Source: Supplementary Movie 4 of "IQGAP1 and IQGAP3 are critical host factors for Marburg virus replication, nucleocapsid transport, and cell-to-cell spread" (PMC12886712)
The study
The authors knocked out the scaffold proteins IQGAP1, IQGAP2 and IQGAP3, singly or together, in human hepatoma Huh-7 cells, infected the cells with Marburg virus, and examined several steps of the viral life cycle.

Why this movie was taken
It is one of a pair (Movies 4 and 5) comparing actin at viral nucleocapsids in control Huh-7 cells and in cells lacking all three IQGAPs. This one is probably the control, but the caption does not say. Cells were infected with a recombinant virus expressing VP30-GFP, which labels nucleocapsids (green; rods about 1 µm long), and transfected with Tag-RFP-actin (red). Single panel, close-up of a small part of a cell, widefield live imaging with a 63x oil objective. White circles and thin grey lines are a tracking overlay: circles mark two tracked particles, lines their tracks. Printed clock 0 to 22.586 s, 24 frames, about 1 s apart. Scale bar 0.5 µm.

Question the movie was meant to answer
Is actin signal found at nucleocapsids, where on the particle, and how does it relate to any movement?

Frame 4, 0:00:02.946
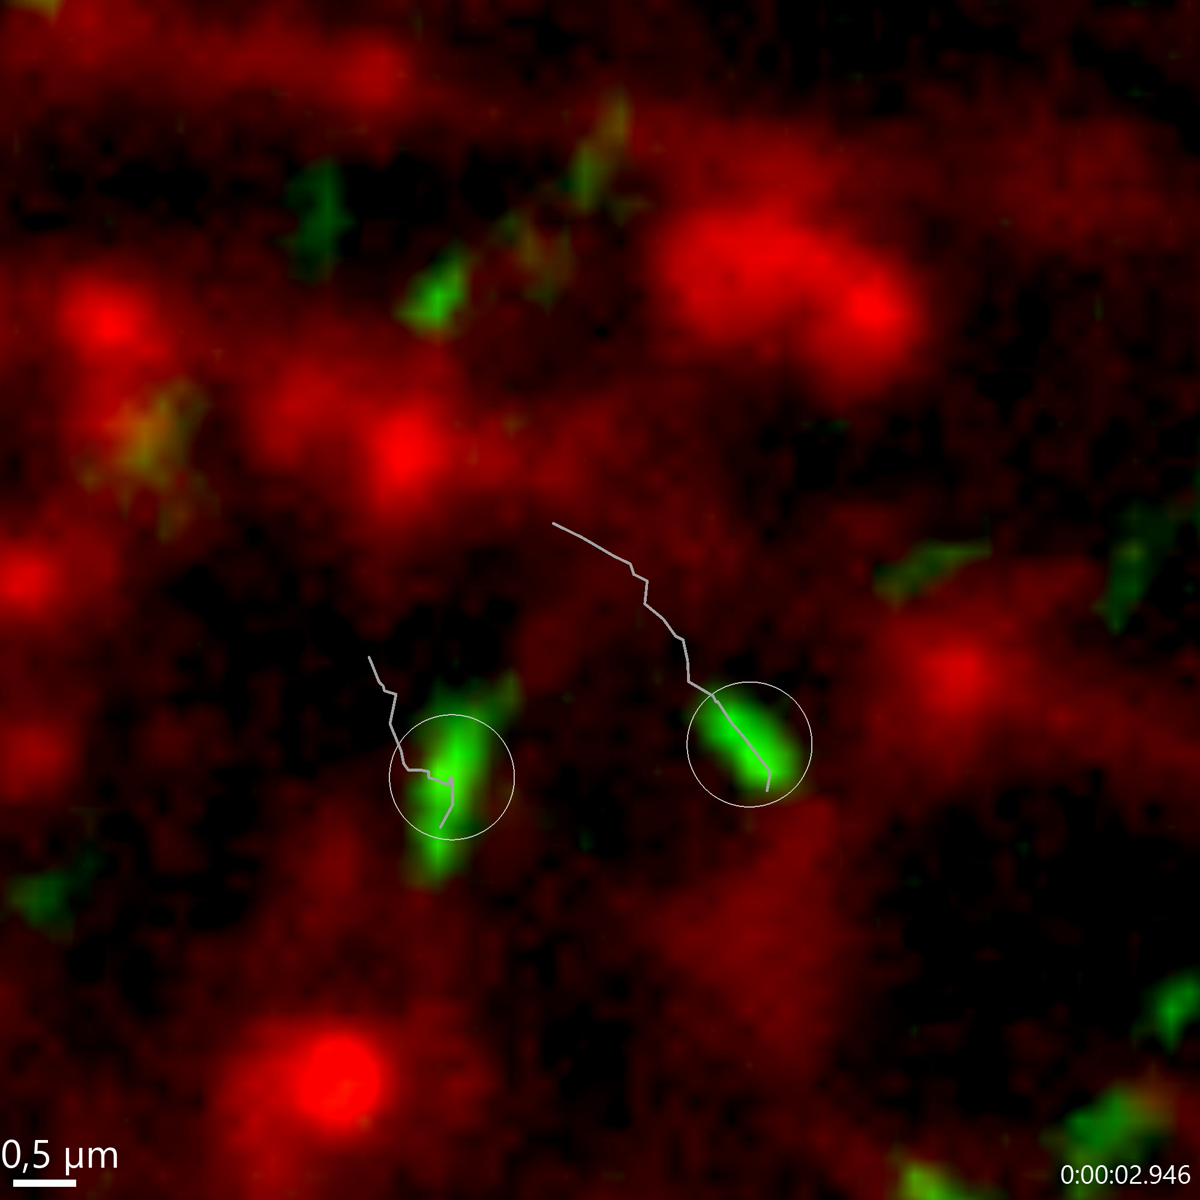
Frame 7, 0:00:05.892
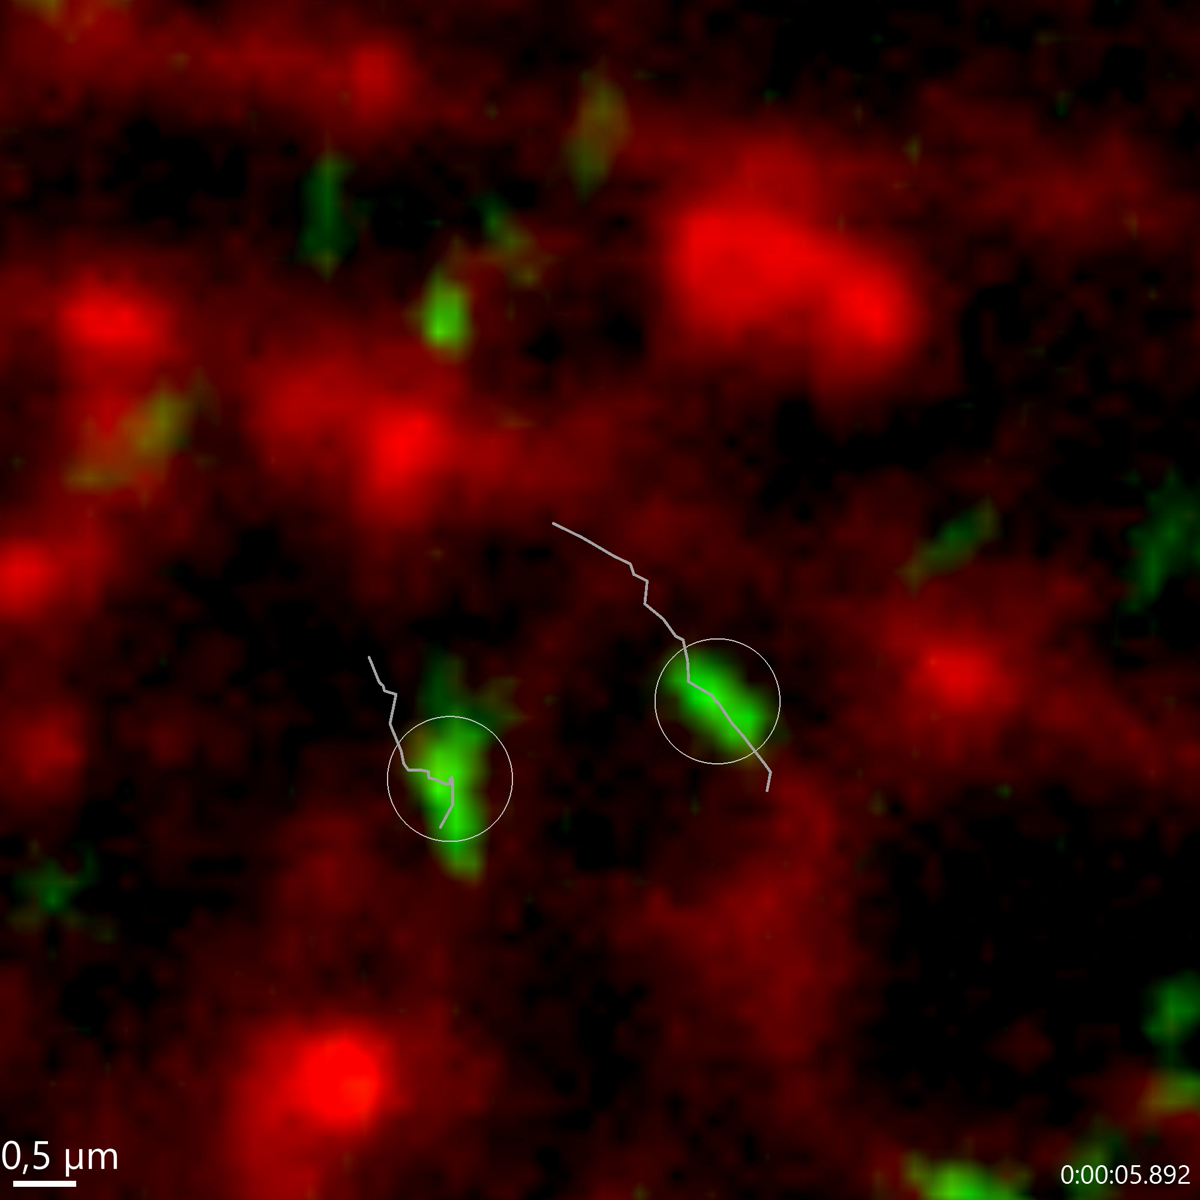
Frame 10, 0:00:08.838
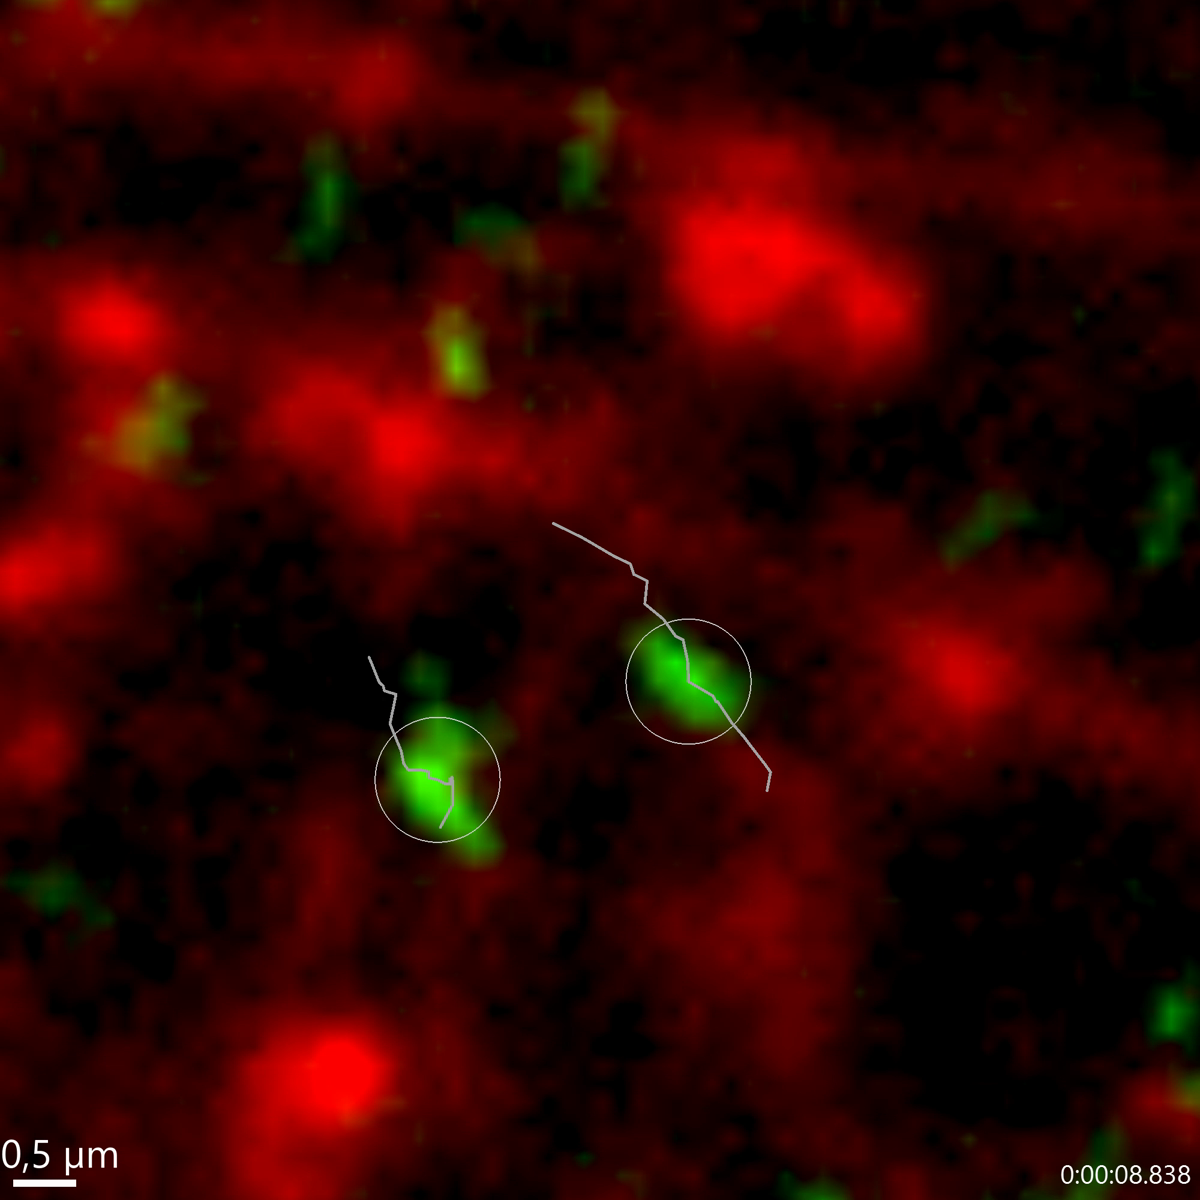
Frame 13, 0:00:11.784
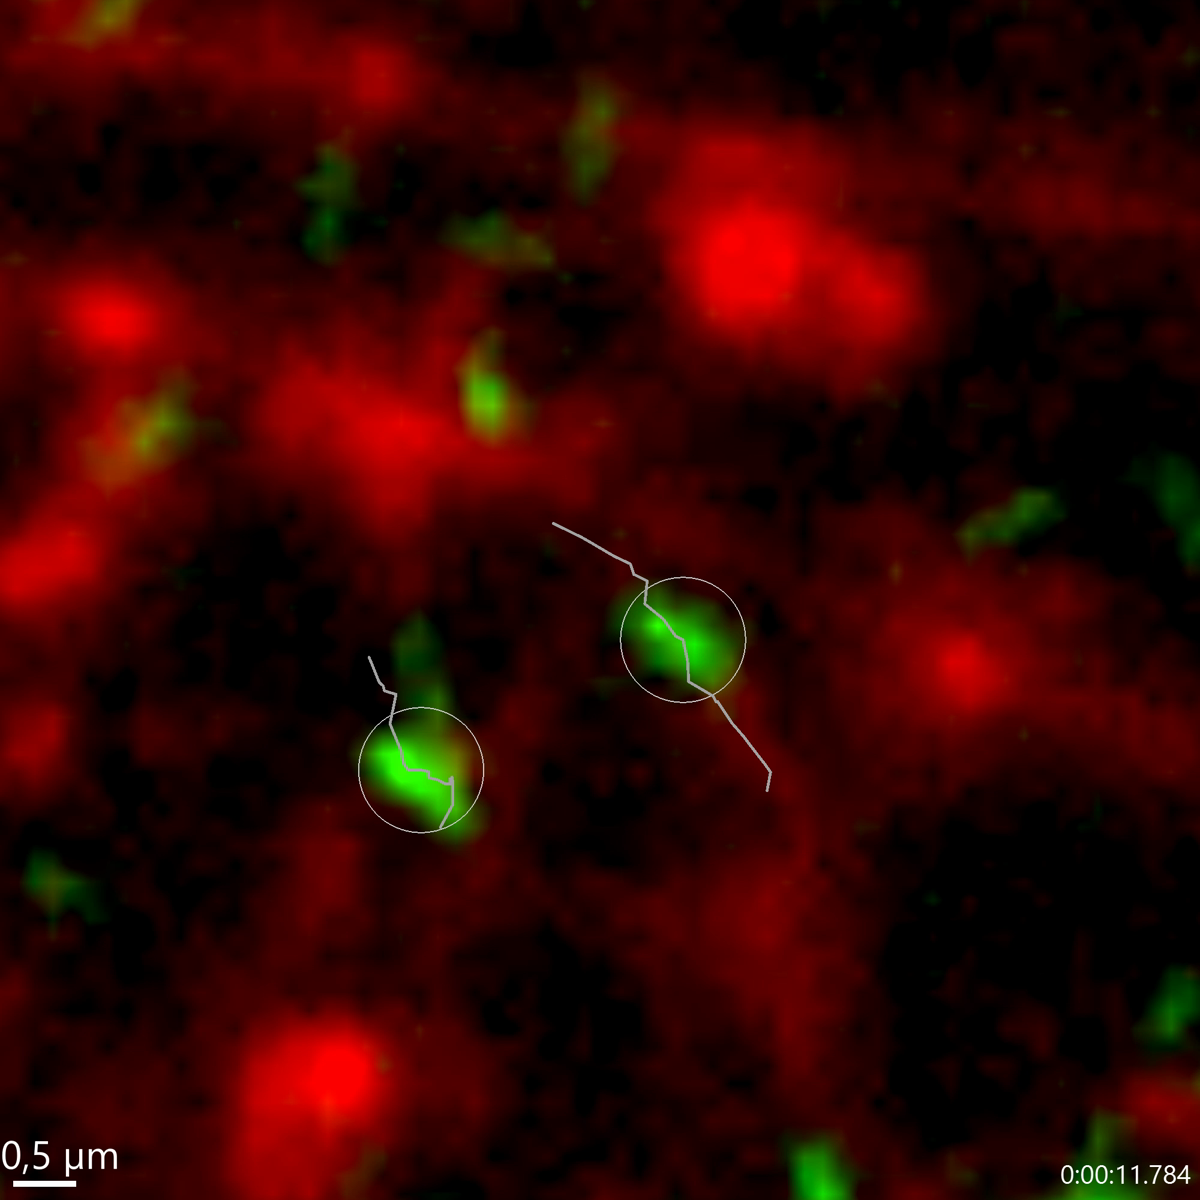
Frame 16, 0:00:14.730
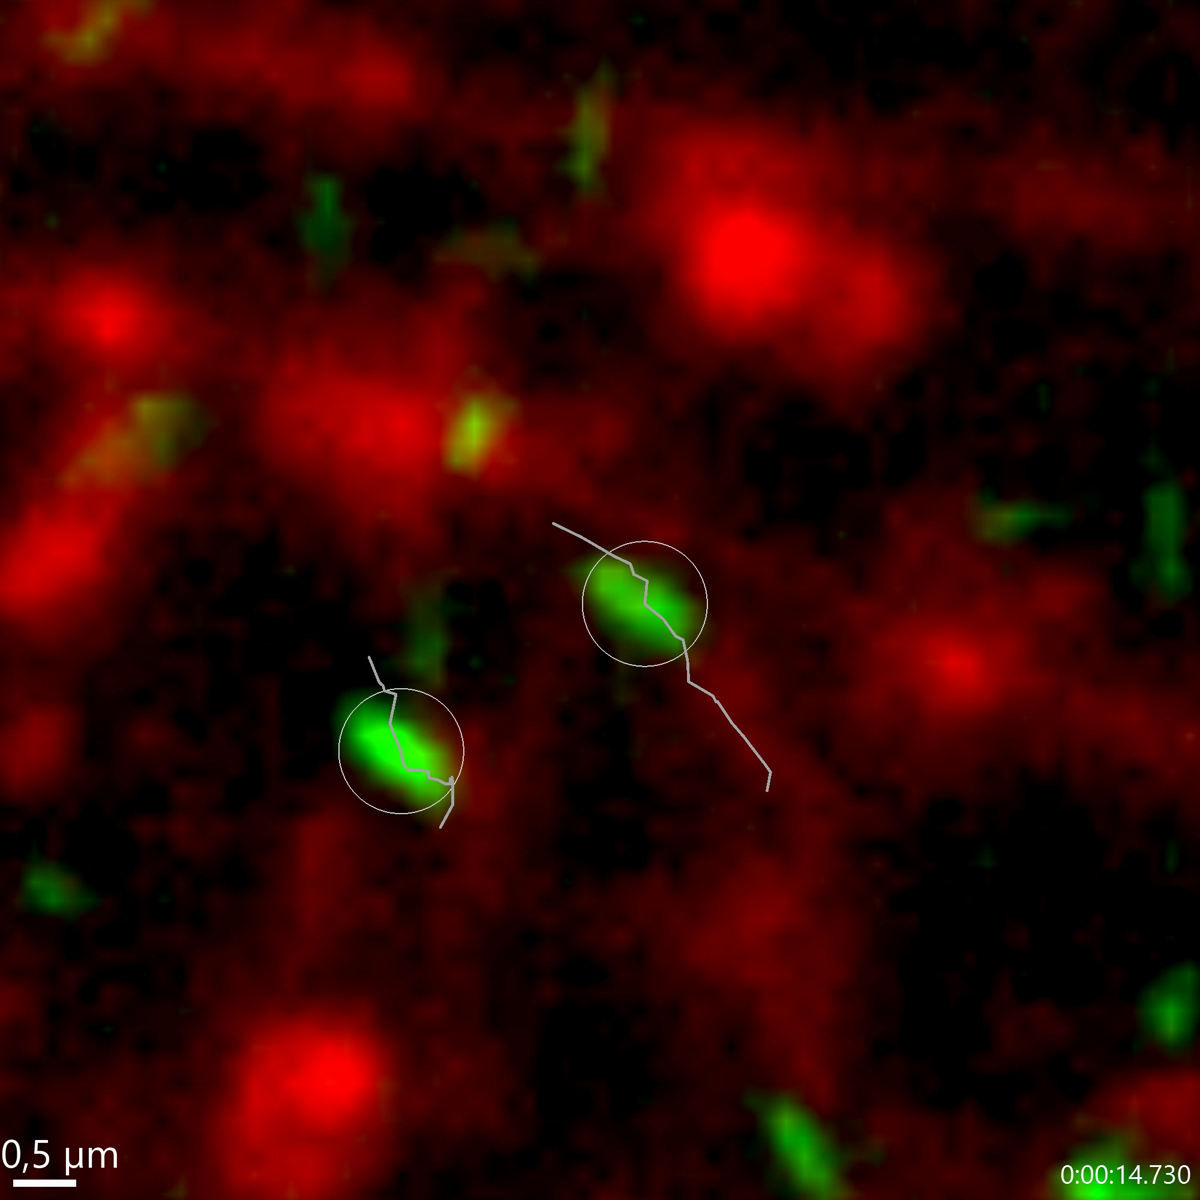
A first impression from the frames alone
The actin tail seems to mature seconds after the rod has passed, instead of being brightest at the rod's rear. Frames: actin along the travelled path rises over several seconds after the VP30-GFP rod has left. No compact actin focus sits at the rear end, and the rear does not brighten during quick steps. Established knowledge: a classic comet tail (Listeria, vaccinia) is densest next to the propelled object and fades with distance. Inference: net actin assembly may continue in the wake, for example if nucleators or branched seeds are shed by the nucleocapsid and keep amplifying. Alternatively, only a few filaments push at the rear and become detectable after later branching. Diffuse actin refilling the space behind the rod, or widefield haze, could also produce this. A delay of several seconds is too long for channel switching within a frame interval of about 1 s.

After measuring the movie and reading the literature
Blur explains much of actin tail's delay
Behind one moving Marburg virus nucleocapsid there is a real actin trail that is brightest 0.5-1 µm behind the rod, but image blur and the rod's slow travel can produce most of its apparent few-second build-up, so slow growth of the trail is neither shown nor excluded.

First, the limits. This rests on one rod, sampled once a second. Red blur, channel order and registration are unknown, and no test here can locate new actin incorporation. The cause of the late rise is therefore untested.

The first reader saw actin rising for seconds along the path just travelled by the right-hand nucleocapsid, with no bright spot at its rear, and suggested that the tail matures in the wake.

The wake is real. Straightened along the track, the path ahead is dark and a bright trail follows the rear edge. On-path actin climbs from about 29 to 78 grey levels after the rear passes. The left strip stays flat, though the right strip rises by about 15. Actin is weaker at the rear than 0.5-1 µm behind it. Across six segments of this one path, half-rise follows rear passage in five and exceeds one frame interval in two; the peak comes 3.4-7.4 s later in all six.

Much of that slowness can be optical. The rod moves at 0.12 µm/s under roughly 0.4 µm of blur. The rod's own green edge falls by half at 0.05 s and 90% at 1.78 s; actin reaches half at 0.74 s and 90% at 3.08 s. Simulations with the real positions bracket the actin curve with 0.5-1 s of assembly; 2 s or more starting at the rear is too late.

Some results go against this reading. An instant tail with no offset fits badly. When decay and start time are free, 2-3 s of assembly beginning 0.7-0.8 s before the rear passes fits better at blur 0.18 µm, and about equally at 0.22 µm. Actin's rise is also wider than the green edge. Multi-second growth is thus not excluded.

Other movies do not settle it. A clear lag appears in one of four: Movie 2, an IQGAP tail, 0.59 s. Movie 3 shows none, Movie 1 a negative and undersampled value, and Movie 5, the only other actin movie, a noisy rise at four of five points without side controls.

The paper reports tails at one end of nucleocapsids but, in the text and the two figures opened, no tail profile or timing. The nearest precedent is baculovirus, where actin at the virus rear is 0.15 of the tail maximum and capping trails by about 1 s. Ebola nucleocapsid-like structures carry pulsing rear tails.

Verdict: a genuine tail peaking behind the rod, of a known kind. Blur plus a lag of a second or less is the simplest account, at about 65%.

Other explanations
1. Multi-second growth that starts along the rod's flank and continues in the wake: favoured by the free-start fits at blur 0.18 µm and smaller, not needed at 0.22 µm; needs an early start or a channel offset of that sign. About 20%, as an alternative to the main explanation. Shed nucleators as the cause: no direct evidence, about 5% (within this 20%).
2. Widefield haze or diffuse refilling: against, the left strip is flat; for, the right strip rises by about 15 and near-left by about 14; that this is tail spread is inference. About 5%.
3. Sideways drift or bending of existing actin: the tail crest moves from -0.03 µm at the rear to 0.16 µm at 1.29 µm behind. About 10%.
Contributors inside the main explanation, not separable: a true lag of up to 1 s, or a channel timing/registration offset. With the labels swapped between Movies 4 and 2, a fixed order would reverse sign, yet both lags are positive, mildly against a pure timing offset; the order is unknown and the tail proteins differ.

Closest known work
Nearest opened: PMC3891563 (passages), baculovirus actin comet tails. At the rear of the virus GFP-actin was 0.15 of its maximum, so peak actin lies behind the rear; in its model, filaments moving off the rear keep polymerising until capped; capping protein is delayed by about 1 s. Same: rod-shaped capsid, peak actin behind the rear, delay scale of about 1 s. Differs: DNA virus, faster, tails normalised by length, not timed at fixed points.
PMC7407605 (passages): Ebola nucleocapsid-like structures with 'pulsative', Arp2/3-dependent rear actin tails, mean 167 nm/s; no post-passage timing in the passages read.
PMC6923871, PMC12607913, PMC4199773: abstract openings only.
Left as new: only a timed intensity profile of one Marburg nucleocapsid's actin tail, with a residual lag not separable from imaging.

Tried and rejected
Side strips: left flat, right and near-left rise partly. Brightness: red means 50-52. Drift: under 1 px to frame 10, later apparent shifts up to 5 px (0.04 µm). Instant-step tail with no offset: rejected. Time-set delay across movies: withdrawn, Movie 3 against. Other Movie 4 rods: the lower-right rod moves beside older actin, with a red streak at its rear in frames 22-24, not profiled; the left tracked rod moves little and overlaps another rod, not profiled. Not run: step-by-step rear brightness, aligned side strips in Movie 5. Checks timed out and were rerun as 23 and 37. Movies 6-10 not opened.

